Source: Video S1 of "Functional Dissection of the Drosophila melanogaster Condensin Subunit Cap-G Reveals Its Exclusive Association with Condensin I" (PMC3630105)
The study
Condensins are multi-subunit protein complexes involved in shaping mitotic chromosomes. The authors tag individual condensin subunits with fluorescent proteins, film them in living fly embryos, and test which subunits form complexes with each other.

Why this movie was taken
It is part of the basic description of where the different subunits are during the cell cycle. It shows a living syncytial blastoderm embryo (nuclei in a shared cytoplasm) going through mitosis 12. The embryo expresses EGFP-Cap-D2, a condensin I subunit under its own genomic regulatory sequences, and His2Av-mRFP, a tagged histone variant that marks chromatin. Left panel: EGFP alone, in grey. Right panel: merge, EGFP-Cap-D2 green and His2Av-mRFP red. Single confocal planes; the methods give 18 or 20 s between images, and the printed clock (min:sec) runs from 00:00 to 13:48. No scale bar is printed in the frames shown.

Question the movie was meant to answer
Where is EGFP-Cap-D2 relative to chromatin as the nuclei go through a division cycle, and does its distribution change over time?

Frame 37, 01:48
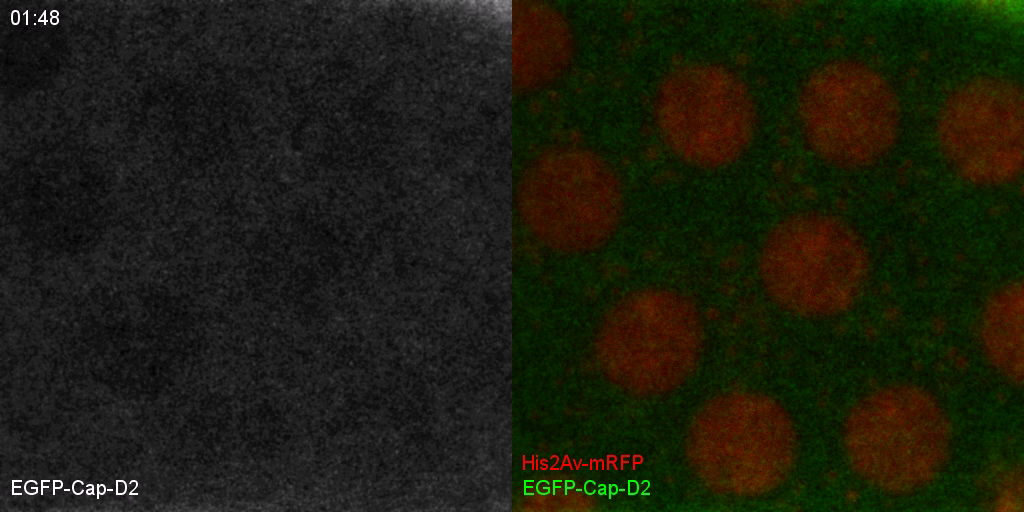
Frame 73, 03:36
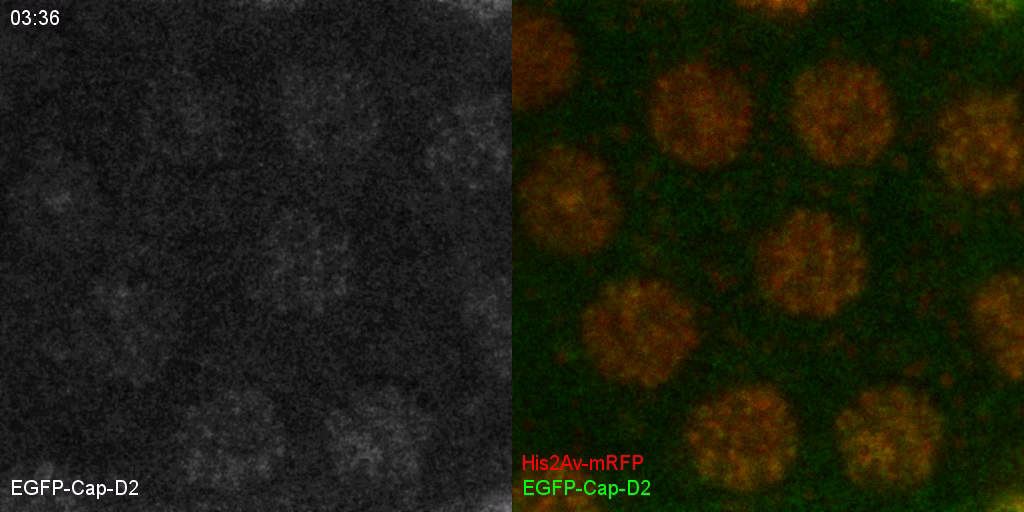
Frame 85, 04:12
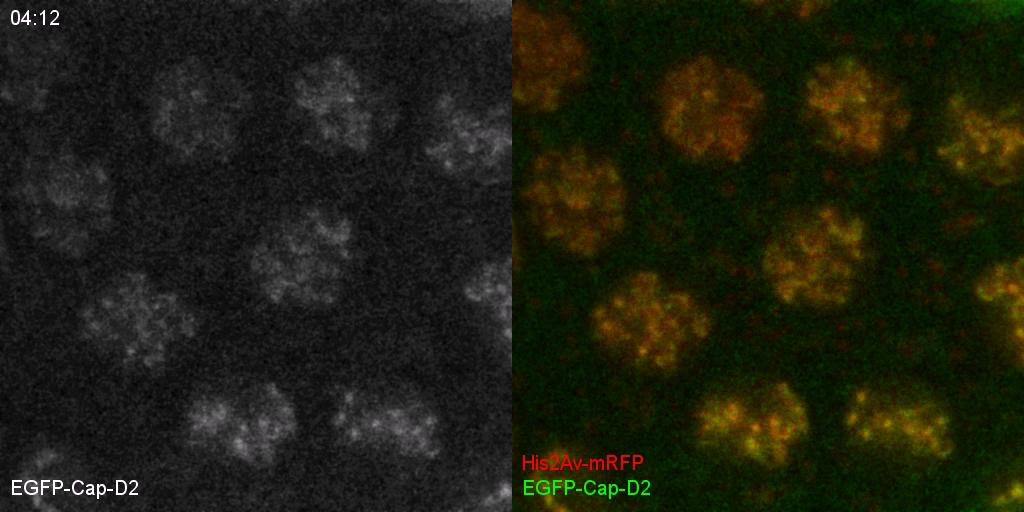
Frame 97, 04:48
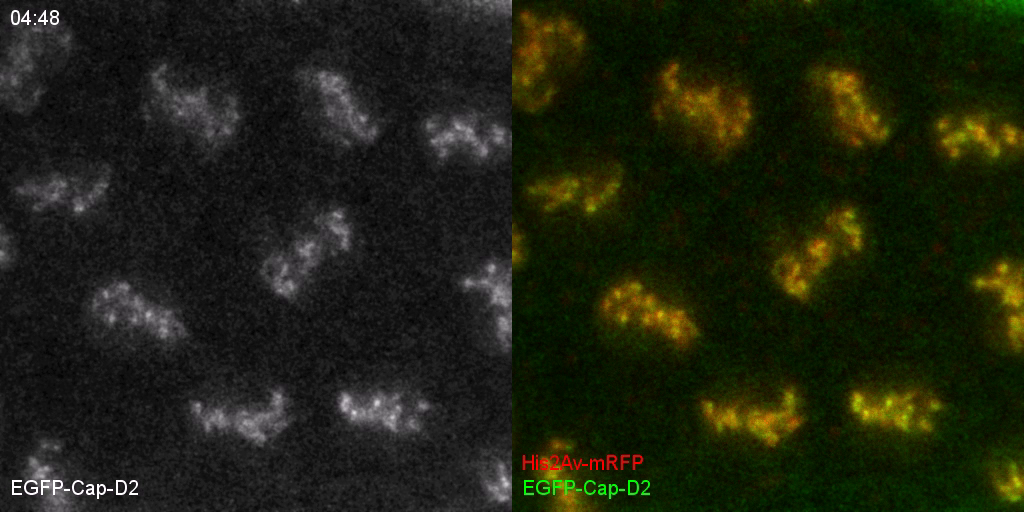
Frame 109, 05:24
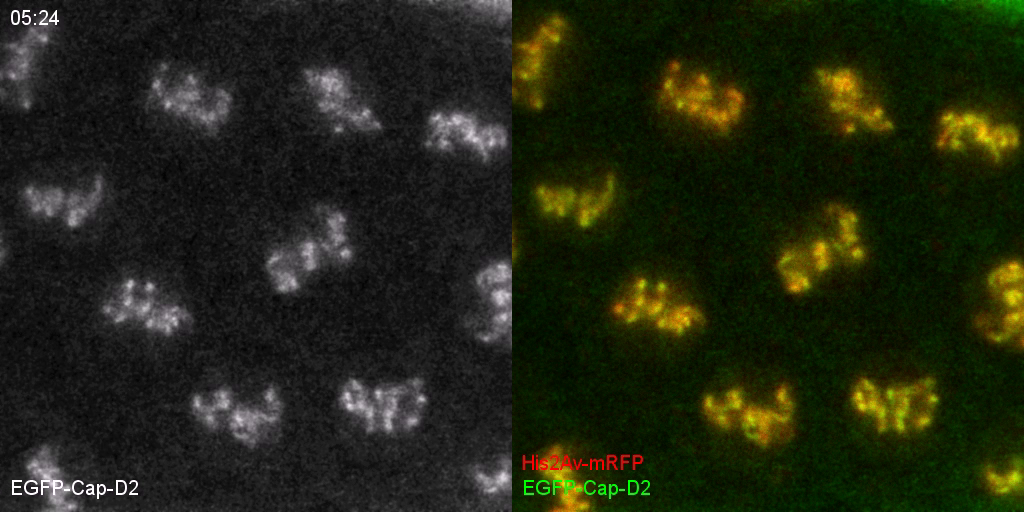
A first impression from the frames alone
Cap-D2 enters in two steps, equalising with cytoplasm and then accumulating while chromatin still fills a round nuclear territory. Exclusion fades gradually from 01:48, nuclei and cytoplasm match at about 02:24-02:42, and a thread-like Cap-D2 pattern appears by 03:18-03:36 while His2Av outlines remain round. Chromosomes leave the round territory only from about 03:54. Condensin I in vertebrate cells mostly gains access at envelope breakdown, so the fly subunit may be admitted earlier through altered pores, import or local envelope opening. The slow first step may be entry without binding and the steep second step retention on chromatin.

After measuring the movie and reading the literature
Cap-D2 enters fly nuclei before chromosomes congress
In five of five tracked nuclei of one living fly embryo, the condensin protein Cap-D2 rose to the level of the surrounding cytoplasm about 100 seconds before the chromosomes drew together, and it had already begun to follow the chromatin pattern by then.

No envelope marker, inert reporter or FRAP accompanies this movie, so how Cap-D2 gets in, and whether the envelope is closed, cannot be tested here. What follows is one embryo and five tracked nuclei.

Cap-D2 belongs to condensin I, which in human cells gains access to chromosomes after envelope breakdown. In this embryo the dark holes in the EGFP image fade while His2Av still fills a round nucleus. That is real. The nuclear/cytoplasmic ratio rises from 0.73 to 1.03 at 02:42 and 1.39 at 03:36, and 5/5 nuclei cross unity 91-106 s before their chromatin area shrinks. Cytoplasm dims as nuclei brighten. Focus drift would work the other way, since the nuclear outline grows and sharpens, and nothing is clipped.

The two-step interpretation is only partly supported. A smooth acceleration describes the rise better than straight segments in 5/5 nuclei before the chromatin shrinks, in one by a trivial margin. Simulation shows that a pause of 72 s at equality would have been seen, but a simple change of rate would not. More telling is where the protein lies. The dependence of EGFP on local His2Av exceeds its own baseline in 5/5 nuclei by 01:48, before the levels match, and climbs steadily afterwards. I favour association beginning during entry. The effect is small then, the baseline is not zero, and the chromatin-poor part also fills, so free entry may still make up much of the early rise.

Anaphase begins at 06:54-07:12 in most nuclei, placing equality about 4.5 min earlier, ahead of the paper's mean NEBD at -3.7 min. This compares one embryo with an average. In the other movies SMC2 equalises only 0-30 s before the chromatin area falls (4/4 nuclei), and Cap-G is nuclear throughout. A size-dependent or complex-dependent barrier, or regulated import, could explain that; so could different embryos, expression levels and tags.

The paper already contains most of this. Fig 1A prints a uniform prophase field, Fig 1B shows Cap-D2 rising before NEBD, and the text reports the SMC2 delay, which shrinks in the mutant background. The passages I read do not discuss entry.

The kind of event is known. In the same embryos Spc105 is imported in prophase before tubulin-defined NEB and binds at once, while Ndc80 subunits wait; in chicken cells the barrier weakens early in prophase. What remains is a measured lead for Cap-D2 and an untested question about the order in which subunits enter.

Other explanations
1. The first reader's version, entry mostly as free protein and then retention (about 20%). For: chromatin-poor EGFP rises with the mean; a two-rate curve is not excluded. Against: coupling to chromatin already rises before equality in 5/5 nuclei; a pause of 72 s or more at equality is excluded. The two readings differ in proportion, and blur prevents a clean split.
2. Ordinary NEBD, dated late by the paper's mean for this embryo (about 14%). For: no marker; one embryo; the 0.7-1.0 min difference compares one movie with an average. Against: the paper's averaged Cap-D2 curve also rises before its NEBD line.
3. Focus drift or out-of-focus haze (about 4%). Against: His2Av area grows and its 20-80 edge sharpens from 12 to 10 px, which should deepen exclusion; cytoplasm falls reciprocally.
4. Bleed-through, bleaching or scaling (about 2%) for the N/C rise. Against: EGFP is dark over bright His2Av early; no clipping. A small constant crosstalk is possible but cannot give a rising slope.

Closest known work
Nearest: PMC3352094 (opened). Same syncytial embryos, cycle 12: Spc105 is excluded in interphase, imported in prophase before tubulin-defined NEB, and binds kinetochores at once; Ndc80 subunits wait for NEB. Left as new: a condensin subunit and a measured lead over congression in one embryo.
PMC3630105 (source, opened): same data; plots the early rise and SMC2 delay, does not discuss entry in passages read.
PMC8823707 (opened): chicken DT40; barrier function lost early in prophase with lamina intact, cytoplasmic proteins reach chromatin before NEBD; condensin I accumulates on chromatin. 
PMC6028534 (opened): human condensin I gains access after NEBD, with a minor prophase chromosomal fraction; its two steps are prometaphase and anaphase, not these.
PMC7260282 (opened): same tags in male meiosis; no prophase entry timing in passages read.
PMC10355831 (abstract in search only): stepwise pore disassembly in worm embryos.
Oliveira 2007 (Barren) was not found in the search; its curve is in Fig 1B.

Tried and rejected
Two- and three-segment fits do not beat a smooth curve before the area fall in 5/5 nuclei, but simulation shows that this test has little power against a plain change of slope, so my first statement that it argues against two phases was narrowed. The SMC2 fits are a mixed control: segments preferred in 6 of 12 windows.
Shifted-pattern z scores were weak singly and were replaced by per-nucleus slopes against baseline.
A check stopped on an error after two nuclei; rerun in a check. Edge width returned NaN; repaired in a check.
Focus drift and clipping were tested and rejected; constant crosstalk is allowed but cannot explain the rising slope.

